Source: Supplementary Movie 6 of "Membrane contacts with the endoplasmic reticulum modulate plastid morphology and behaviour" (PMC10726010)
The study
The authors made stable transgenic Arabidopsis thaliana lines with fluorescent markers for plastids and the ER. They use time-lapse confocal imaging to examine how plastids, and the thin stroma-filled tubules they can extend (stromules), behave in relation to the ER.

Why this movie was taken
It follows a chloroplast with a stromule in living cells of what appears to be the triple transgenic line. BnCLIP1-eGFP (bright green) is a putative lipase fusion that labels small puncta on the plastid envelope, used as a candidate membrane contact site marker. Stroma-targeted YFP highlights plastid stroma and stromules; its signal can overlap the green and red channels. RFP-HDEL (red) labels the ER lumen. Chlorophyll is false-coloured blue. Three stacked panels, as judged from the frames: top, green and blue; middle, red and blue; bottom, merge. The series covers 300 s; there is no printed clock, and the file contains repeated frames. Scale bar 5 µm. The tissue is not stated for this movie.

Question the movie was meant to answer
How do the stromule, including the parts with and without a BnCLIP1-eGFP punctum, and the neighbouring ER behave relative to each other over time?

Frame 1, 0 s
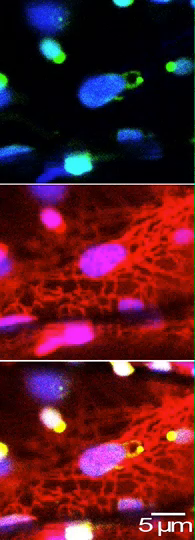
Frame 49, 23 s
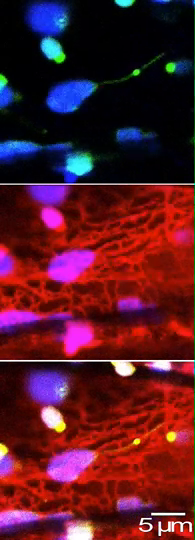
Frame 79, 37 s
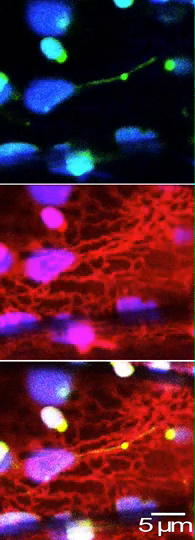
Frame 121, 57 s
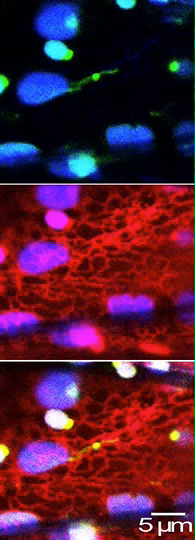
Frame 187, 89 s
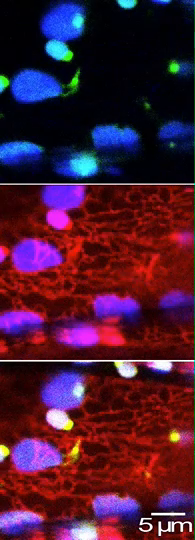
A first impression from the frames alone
A third, very faint tubule with a weak punctum near its end travels the same way as the retreating chloroplast. The close-up shows a dim spot at the end of a faint line between 0 and about 23 s. The spot then moves steadily in the same general direction as the chloroplast body and is almost out of the close-up by 68 s. By rough measurement from the sheets it moves about 7 µm, while the trailing edge of the chloroplast moves about 9-10 µm over the same period. The earlier notes do not mention it. Two separate plastid structures moving in parallel while other plastids stay put suggests a shared local flow or actin track. That would weaken the idea that a distal tether alone explains the stretching of the main stromule. The spot may be a BnCLIP1 punctum on a retracting stromule, but its parent plastid is not visible. It could also be another small compartment or marker overlap.

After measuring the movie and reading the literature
Faint neighbouring plastid tubule retracts along its own path
In one movie, a faint tubule with a dot near its tip draws back to the left while a nearby chloroplast also moves left, but it follows its own curved path at its own pace, which looks like ordinary tubule retraction although its cause and its parent plastid were not seen.

What could not be tested comes first: the parent plastid is outside the field, GFP and YFP cannot be separated in these frames, and no cytoskeletal marker or inhibitor is present. Everything below rests on one spot and one chloroplast in one movie.

The first reader saw something real. With green raised, a thin line enters from the left edge and ends near a small spot below the central chloroplast. It was followed in 24 of 24 independent scans; most file frames are repeats. It stands clear of local noise in 7 of 7 scans checked. From 0 to 66 s it moves 6.9 µm left and 2.4 µm up; the chloroplast centre moves 9.5 µm left and hardly vertically. The spot leaves the field at about 75-95 s.

The proposed meaning is not supported. Objects carried rigidly by one current should speed up and slow down together. Their velocities correlate at -0.10 over 23 steps. The same measure gives 0.98 for two readings of the same chloroplast, and simulated shared flow with 1-2 pixel noise gives medians of 0.86-0.65. The chloroplast moved 2.6 µm at 17-23 s while the spot moved 0.2 µm, and reversed at 37-46 s while the spot did not.

Some results lean the other way. Direction agrees in 4 of 5 epochs. The smoothed correlation is 0.34, and uncorrected lags range from -0.63 to 0.46. The chloroplast correlates only at 0.39 with its own stromule's punctum, so a loose link could be missed.

The path is more telling. The spot returns along the line's earlier course at a median distance of 0.15 µm, with little line signal ahead of it. The early part of that comparison is partly circular, the later part is not. I infer a stromule with a BnCLIP1-eGFP punctum near its tip, shortening along its axis (about 75%). Retreat of the whole unseen plastid cannot be separated from this.

The spot does not bear on the tether question. The main punctum stays at x = 131-137 px from 6 to 29 s while its chloroplast centre moves from 91 to 63 px. That is compatible with distal holding plus body movement, whose causes are untested.

Figure 4 and Movie 5 already show this class of event. Figure 5 shows an unlabelled dot where this spot would be. Published work describes retracting stromules with envelope patches and retraction along microtubules. The observation is sound; the event is ordinary.

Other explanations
1. The whole off-field plastid retreats and drags its extension left along the same path (about 13%). For: the proximal end is off-field. Against: nothing measured; it cannot be separated here from true shortening.
2. Bulk cytoplasmic or ER flow carries both (about 5%). For: same net direction. Against: velocities do not correlate where simulated shared flow would; the chloroplast reverses at 37-46 s and the spot does not; an ER box around the spot shows a net x shift of about -2 px against about -47 px for the spot (integer-pixel, weak).
3. Shared actin or microtubule orientation with independent motion (about 5%). For: same broad direction. Against: different curvature; no cytoskeletal marker, so untested.
4. Noise, stage drift or ER bleed-through (about 2%). Against: contrast in 7 of 7 scans checked, continuous track in 24 of 24; the left-edge plastid moved only -0.3 µm in x (but -1.3 µm in y).

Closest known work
PMC10726010 (source, opened) is nearest: Figure 4/Movie 5 show a punctum-bearing stromule retracting to its body. Different here: this faint tubule is not described, and it is compared with a neighbouring chloroplast.
PMC5995270 (opened, passages): envelope-protein patches on extending and retracting stromules, with patches returning to the body; no comparison with a neighbour.
PMC5815851 (opened, passages): stromules extend and retract in line with microtubules and are anchored by actin; extension 0.057-0.146 µm/s. The spot here averages 0.10 µm/s in x, but it is shortening, and in another species.
PMC13680970 (opened, passages): tests direct and indirect organelle motion, including hydrodynamic flow; the passages read do not concern stromules.
PMC4719081 (opened, passages): review; stromules extend and retract relative to the plastid body.
Left as new: only the description of this one unlabelled event and its lack of velocity coupling to its neighbour.

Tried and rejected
Lagged and smoothed velocity correlations gave mixed values and no conclusion. Block-shift tracking of the ER is integer-pixel and used only as weak support. Automatic tracking of border plastids merged or swapped two labels and is not used, so the claim that other plastids stay put was not properly tested. The box over the lower border plastid shifted right in a check but may reflect shape change, so it is not used. The right-hand faint spot tracker jumped between objects. The Movie 2 tracker failed. First attempts on Movies 5 and 2 ran out of memory.

